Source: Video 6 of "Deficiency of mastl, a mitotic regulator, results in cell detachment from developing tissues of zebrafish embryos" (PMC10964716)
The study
The authors use zebrafish embryos carrying a mutation in mastl, a kinase that functions in mitotic progression, and their siblings, and image living cells of the tailbud, including the chordo-neural hinge (CNH), the primordium of axial tissues.

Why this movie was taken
It belongs to the time-lapse series following individual CNH cells. Green is Kaede driven by the foxa2 promoter, marking CNH cells; magenta is Histone H2A-mCherry from injected mRNA, marking nuclei and chromosomes. The embryo is either a mastl kt441b homozygote or a sibling; which one is not certain. The three panels appear to be orthogonal views of one confocal stack, with white crosshairs apparently marking the same point in each. The inset drawing of an embryo has a small red-orange outline, apparently the imaged region. Confocal stacks (40x water lens) were taken every 3-4 min, at about the 8 to 16-somite stage. No clock or scale bar is visible in the frames supplied.

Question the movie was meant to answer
What happens over time to the chromosomes and the position of the marked cell relative to the green tissue?

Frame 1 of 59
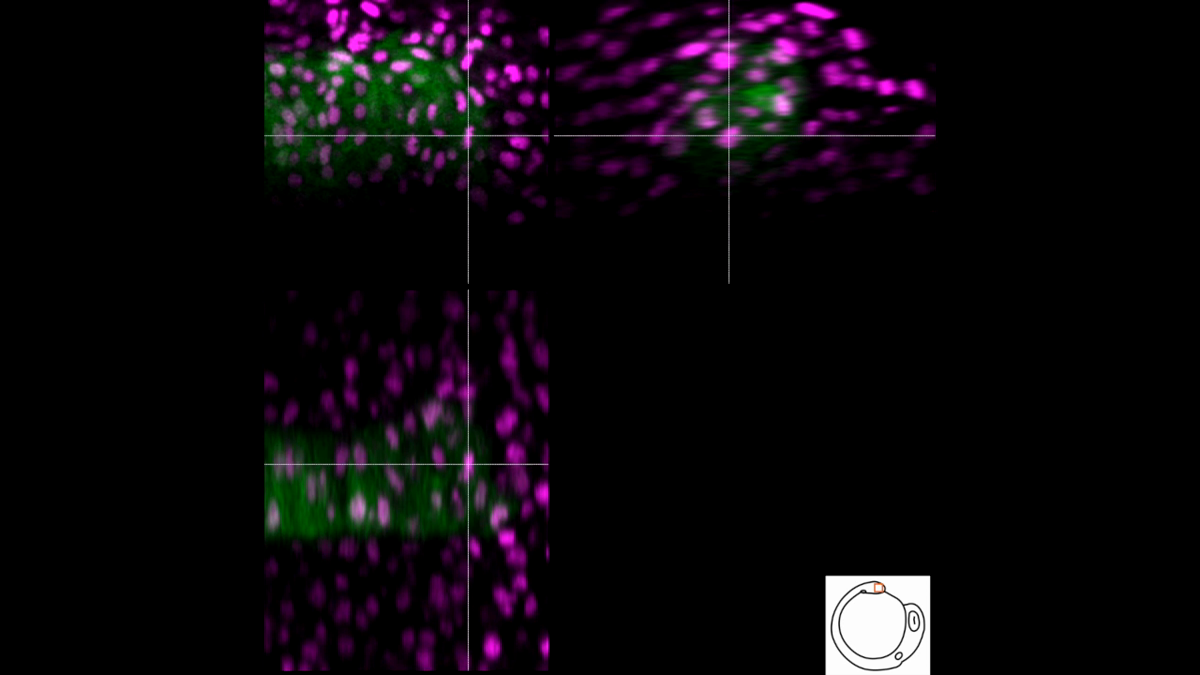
The tailbud is extending the body axis, and its chordo-neural hinge (CNH) supplies cells to midline tissues such as notochord and floor plate. Cells that have switched on the foxa2 promoter fill with Kaede and form a midline cord, a broad band in two views and a compact core in cross-section. The band thins out at one end, probably the posterior limit of the CNH, beyond which lie mostly Kaede-poor tailbud nuclei. Unlabelled cells also flank the cord and are probably paraxial mesoderm and neural tissue.

In zebrafish, tailbud proliferation is low and axis elongation relies mainly on cell movement (PMC13615686), so a mitosis here is worth following: each daughter must receive a full genome and stay with, or join, the right tissue. In other systems Mastl (Greatwall) phosphorylates ENSA/ARPP19, which restrains the phosphatase PP2A-B55 so that Cdk1 substrates stay phosphorylated through mitosis (PMC6282046). Its loss can leave chromosomes poorly condensed or missegregated. This embryo's genotype is uncertain.

The marked cell is probably in mitosis, near the ending edge of the Kaede domain where the signal is weak. Its H2A-mCherry is the brightest in the cord at its level and forms a slim bar across the anterior-posterior axis, as expected of a metaphase plate seen edge-on, though a slim interphase nucleus remains possible. Most neighbours have smooth, oval interphase nuclei.

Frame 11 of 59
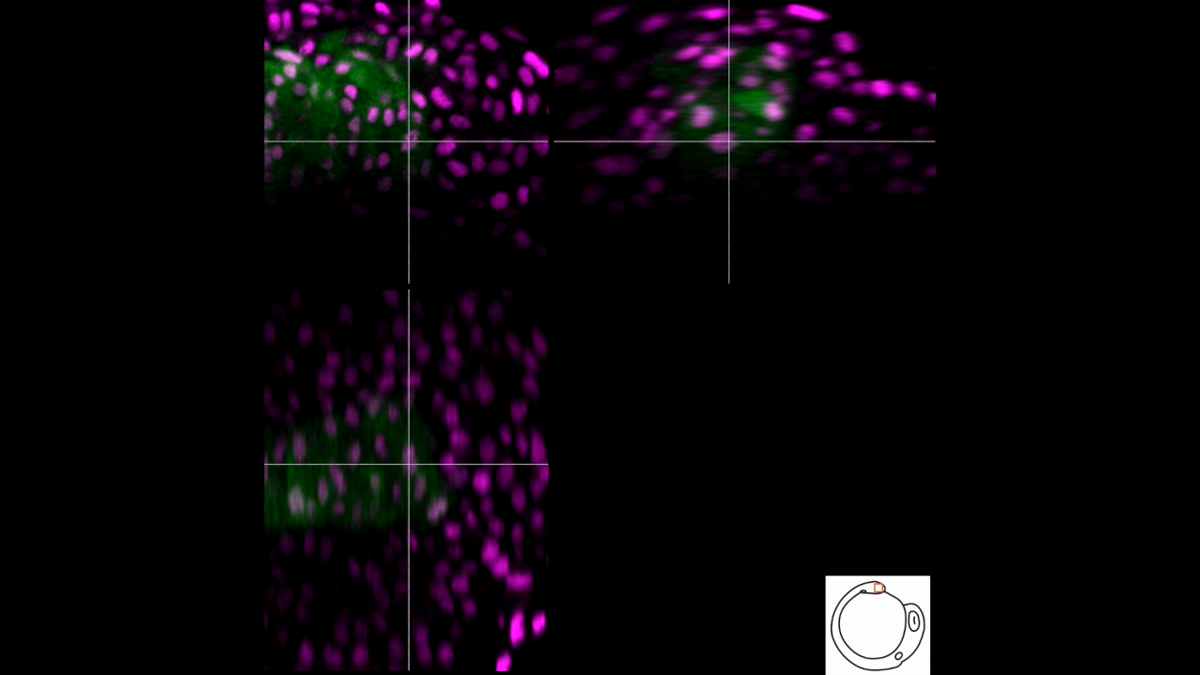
The marked cell is probably still in mitosis, one stack (3-4 min) later. Its H2A-mCherry has opened from a slim bar into a broad, tilted ring or pair of arms around a paler centre, unlike the evenly filled ovals of nearby interphase nuclei. This would fit a ring of chromosomes on the spindle, seen tilted because the spindle has rocked, or sister sets just starting to part along their middle. The dimmer signal does not by itself mean decondensation: Kaede and nearby nuclei are dimmer too, and a tilted ring spreads its chromatin over more of the optical section. An interphase nucleus with a large nucleolus is a less likely alternative. No separated sister sets can be identified yet.

The whole field has jumped anteriorly by about three nuclear lengths, and the marked cell moves by almost the same amount, keeping its place among its Kaede-positive neighbours. Nuclei outside the cord shift with it, so embryo or stage movement explains the displacement, with no sign of active migration. The cell remains near the posterior limit of the Kaede domain and at the margin of the core in cross-section, so it is dividing within the CNH territory.

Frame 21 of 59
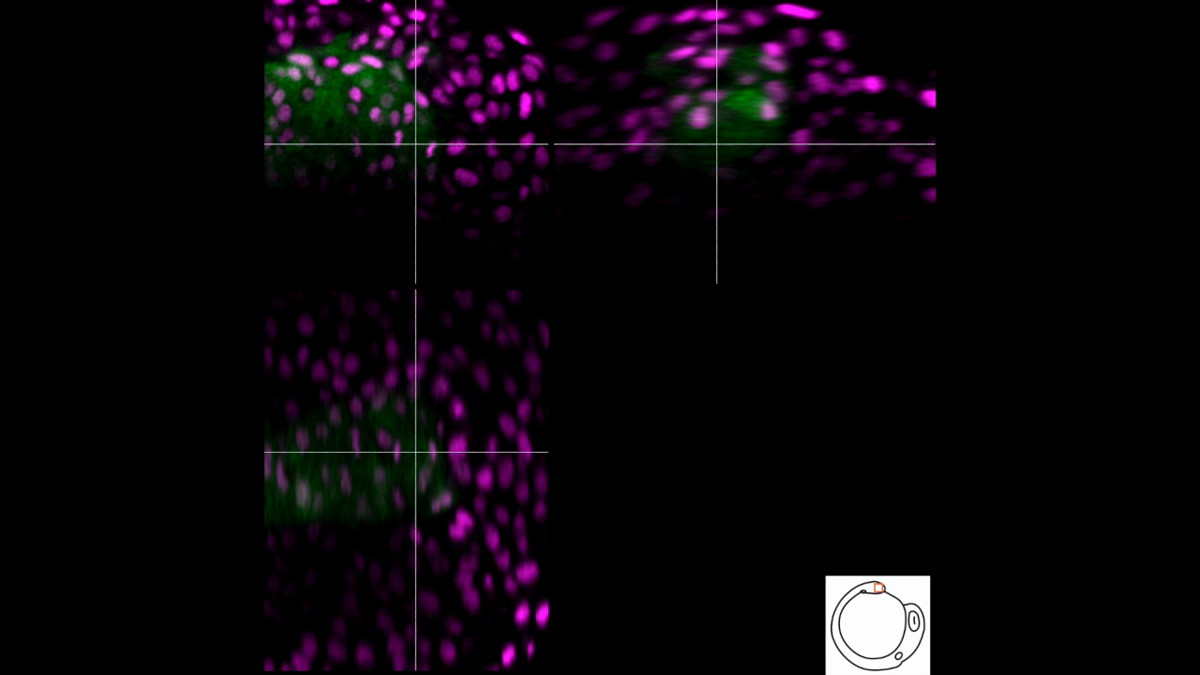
The marked cell has divided its chromosomes and is now in anaphase. Where one broad chromatin mass lay, two slim, compact, slightly curved H2A-mCherry plates lie on either side of the marked point, similar in size and roughly parallel. The gap between their centres is about two plate lengths. The cross-section through the marked point shows no nucleus, as expected for a plane passing between separated sister sets. The spindle lies close to the anterior-posterior axis, within about 20 degrees in this view, so each plate lies across the cord.

The anterior set lies inside the foxa2 domain and the posterior set nearer its edge, where Kaede is weaker, so neither has left the CNH. No bridge or lagging chromatin is visible between the plates, though the marker lines hide part of the midzone and a thin bridge could be missed. In Mastl-null mouse fibroblasts more than 90% of divisions showed anaphase bridges, against about 10% in controls (PMC5025047). Segregation here therefore looks orderly, but one cell in a different system leaves the genotype open.

If this is the next stack, the sisters separated within 3-4 min of the ring-like figure. That is a normal pace for anaphase, and it supports reading the earlier bar and ring as stages of the same mitosis.

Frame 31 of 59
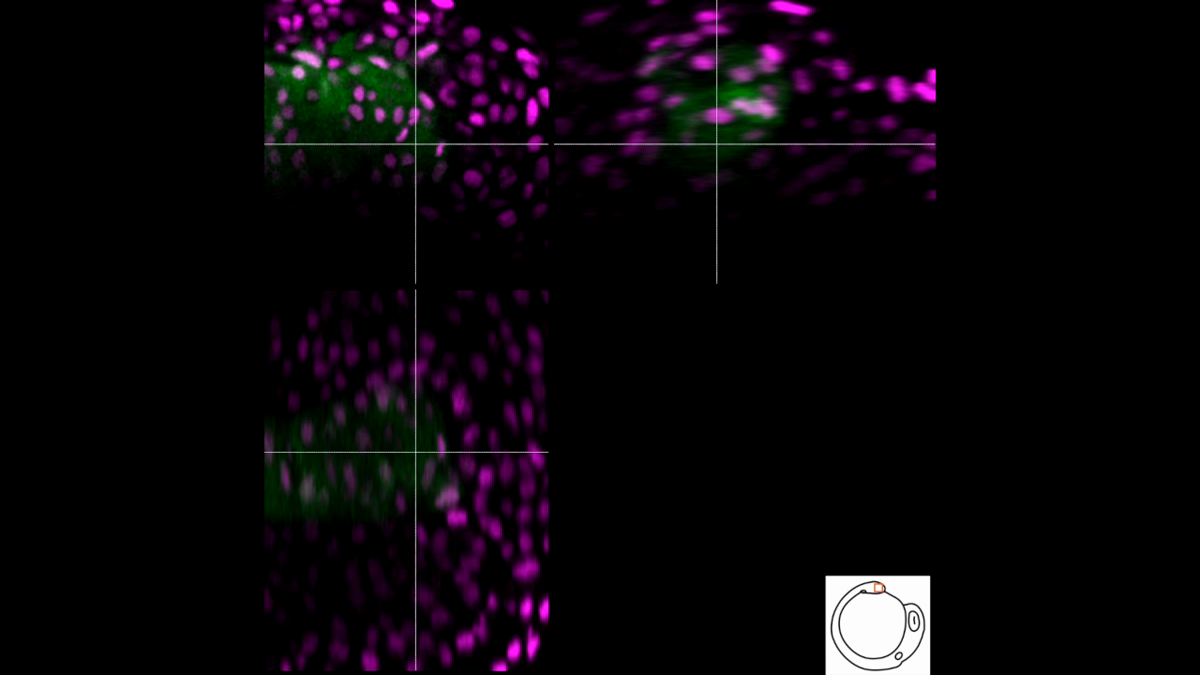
The marked cell's sister chromatin sets are in late anaphase or telophase. Both are still slim and compact, with peak H2A-mCherry close to that of the previous stack, so decondensation has hardly begun. That is expected if only 3-4 min have passed. Their centres have moved apart by roughly a tenth more, the small further separation that spindle elongation would give, though tissue movement could add to it. The anterior plate has also turned, so the two are no longer exactly in step.

The surrounding tissue drifts slightly posteriorly. The anterior set moves with it and the posterior set a little further, which accounts for the wider gap without active migration. The anterior set remains inside the foxa2 domain, and the posterior one in weaker Kaede beside the edge, so both daughters are still associated with the CNH.

The space between them holds no visible bridge, lagging chromosome or fragment, which gives no sign of a mastl-like segregation defect. The plasma membrane is not marked, so cytokinesis cannot be judged. The bright nuclei new to the cross-section probably drifted into its plane.

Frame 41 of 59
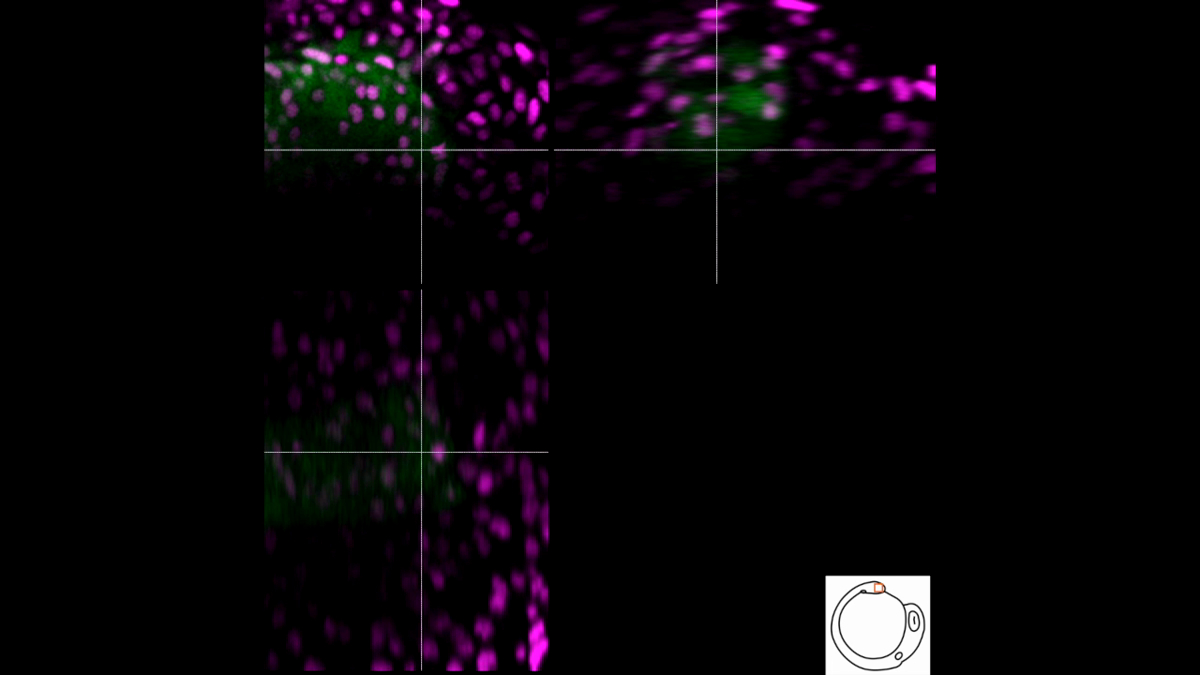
The marked cell's daughters are leaving mitosis. The anterior chromatin set has rounded from a slim plate into a small oval nucleus, and its peak H2A-mCherry has fallen by almost half while a nearby cord nucleus dimmed by only about an eighth. Its chromosomes have therefore probably decondensed within one stack interval (3-4 min). This is the reverse of condensation for a new mitosis.

The posterior set has also dimmed at its peak but is broader and irregular, a bright wedge with a paler lobe. It is probably a nucleus re-forming as its chromosomes spread, seen at an angle. An overlapping nucleus could supply the paler lobe, and a lobed nucleus after poor segregation cannot be excluded from this view. No bridge joins the two daughters and no separate fragment is visible.

The gap between them has stopped growing and is slightly narrower, as expected once the spindle no longer pushes them apart, although tissue jostling could do the same. The anterior daughter stays within the foxa2 domain. The posterior one stays in its weaker edge, next to Kaede-poor tailbud nuclei, so both remain in the CNH. The marked point lies midway between them and holds no nucleus, as it should if the pair is being followed.

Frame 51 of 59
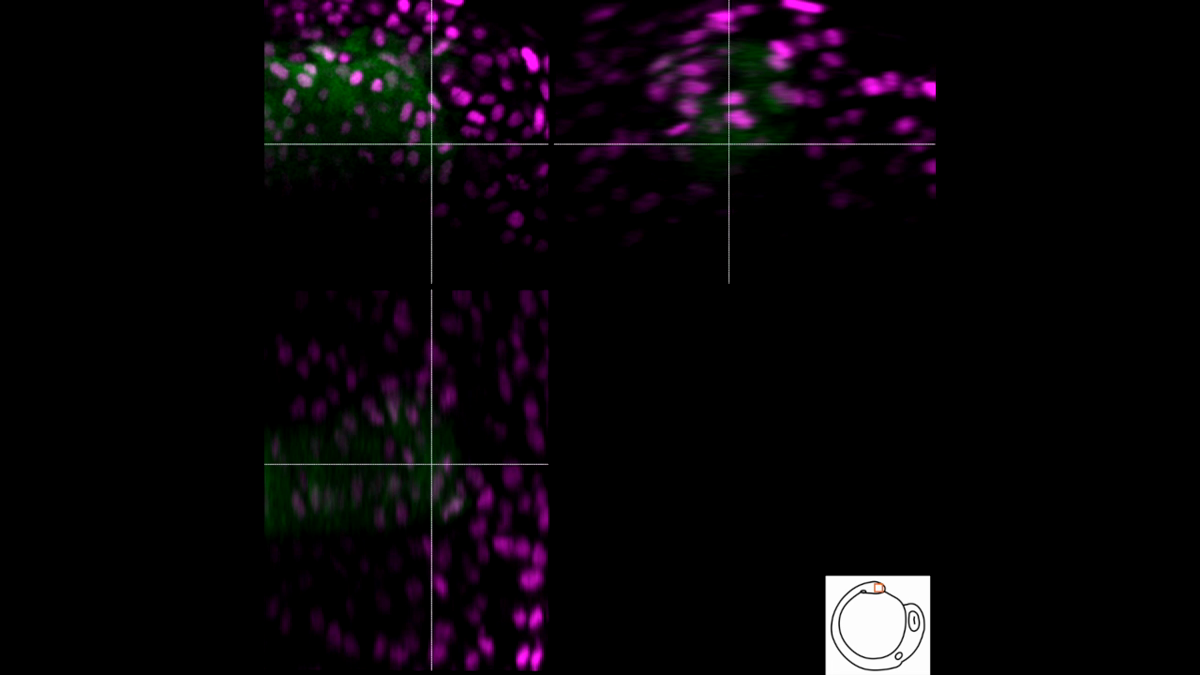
The marked cell's two daughters are back in, or close to, interphase within the CNH. The anterior nucleus is a dim, smooth oval like its cord neighbours. The posterior nucleus has lost its wedge and paler lobe and is now small and smooth, still brighter than its sister, so it may be decondensing more slowly or be seen end-on. The lobed shape of the previous stack was therefore probably transient or a matter of angle. No bridge or chromatin fragment is visible near either daughter.

Both daughters drift posteriorly with the tissue and lie slightly closer together than before, less than two nuclear lengths apart, with no sign of migration by either. Kaede is stronger around the anterior daughter and weaker around the posterior one beside the domain's edge. In cross-section the marked point lies in the faint lower part of the foxa2 core. Retention of both in the CNH still looks likely. If the images are consecutive stacks, the course from a mitotic chromosome mass to two re-formed nuclei has taken about 15-20 min.

Outside the cord, one tailbud nucleus is irregular and broken into clumps where its neighbours are smooth. It may be in prometaphase or dying, and one such cell does not reveal the genotype.

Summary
The CNH is a progenitor pool at the posterior end of the foxa2 cord that feeds axial tissues. Here one of its cells passes through a mitosis. A condensed chromosome bar (frame 1) opens into a tilted ring-like figure (frame 11), splits into two parallel plates (frame 21), and moves slightly further apart (frame 31). The plates then round up and dim into two nuclei (frames 41 and 51). The movie holds only six distinct stacks, each shown for about ten frames. At 3-4 min per stack it covers about 15-20 min, though no clock confirms this. That is a plausible time for metaphase to early interphase in a zebrafish embryo.

The Kaede-positive cord stays cohesive throughout. The whole field jumps anteriorly between the first two stacks and then drifts slowly posteriorly, so most of the cell's displacement is tissue, embryo or stage movement. From frame 21 the marked point lies at or near the midpoint between the two daughters, as expected if the pair is being followed. Mastl's role cannot be judged from one cell of uncertain genotype.

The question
The movie answers this largely. The chromosomes segregate into two similar sets between frames 11 and 21 and decondense between frames 31 and 41. No bridge, lagging chromatin or fragment is visible, though the marker lines hide part of the midzone. The posterior daughter looks irregular in frame 41 but smooth in frame 51. The early stages are less certain: frame 1 is probably metaphase, and frame 11 a tilted plate or the very start of anaphase. Cytokinesis is not reported, because no membrane marker is present.

The cell divides at the weak posterior margin of the Kaede domain. Both daughters stay there, the anterior one inside the domain and the posterior one in weaker Kaede near its edge (frames 21-51). Neither visibly leaves the foxa2 territory. Mastl-null mouse fibroblasts often form anaphase bridges (PMC5025047), but one orderly division is not enough to assign this embryo as a sibling.

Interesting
1. The sisters separate within about 20 degrees of the anterior-posterior axis in the plane shown, at the domain's edge, and Kaede is weaker around the posterior one. Oriented division could help lengthen the cord, or place daughters in unequal foxa2 environments. I am confident of the orientation of this one event and have low confidence that it is a rule. Spindle angles and daughter fates could be measured in many CNH cells with a membrane marker.

2. The daughters do not look alike as they leave mitosis: the anterior nucleus is round and dim by frame 41, while the posterior one is irregular and then small and brighter in frame 51. Slower decondensation, viewing angle or a mild segregation fault could explain this. Confidence is low. Faster stacks of many divisions in genotyped embryos, measuring total H2A-mCherry per daughter, would test it.

3. In cross-section, Kaede is often brightest in an off-centre pocket of the core (frames 1, 11 and 41), less distinctly in frame 51. Neighbouring cells may differ in foxa2 promoter activity, perhaps foreshadowing different axial fates, though depth and plane changes also matter. Confidence is low. Quantifying Kaede per tracked cell, then staining for notochord and floor-plate markers, would test this.

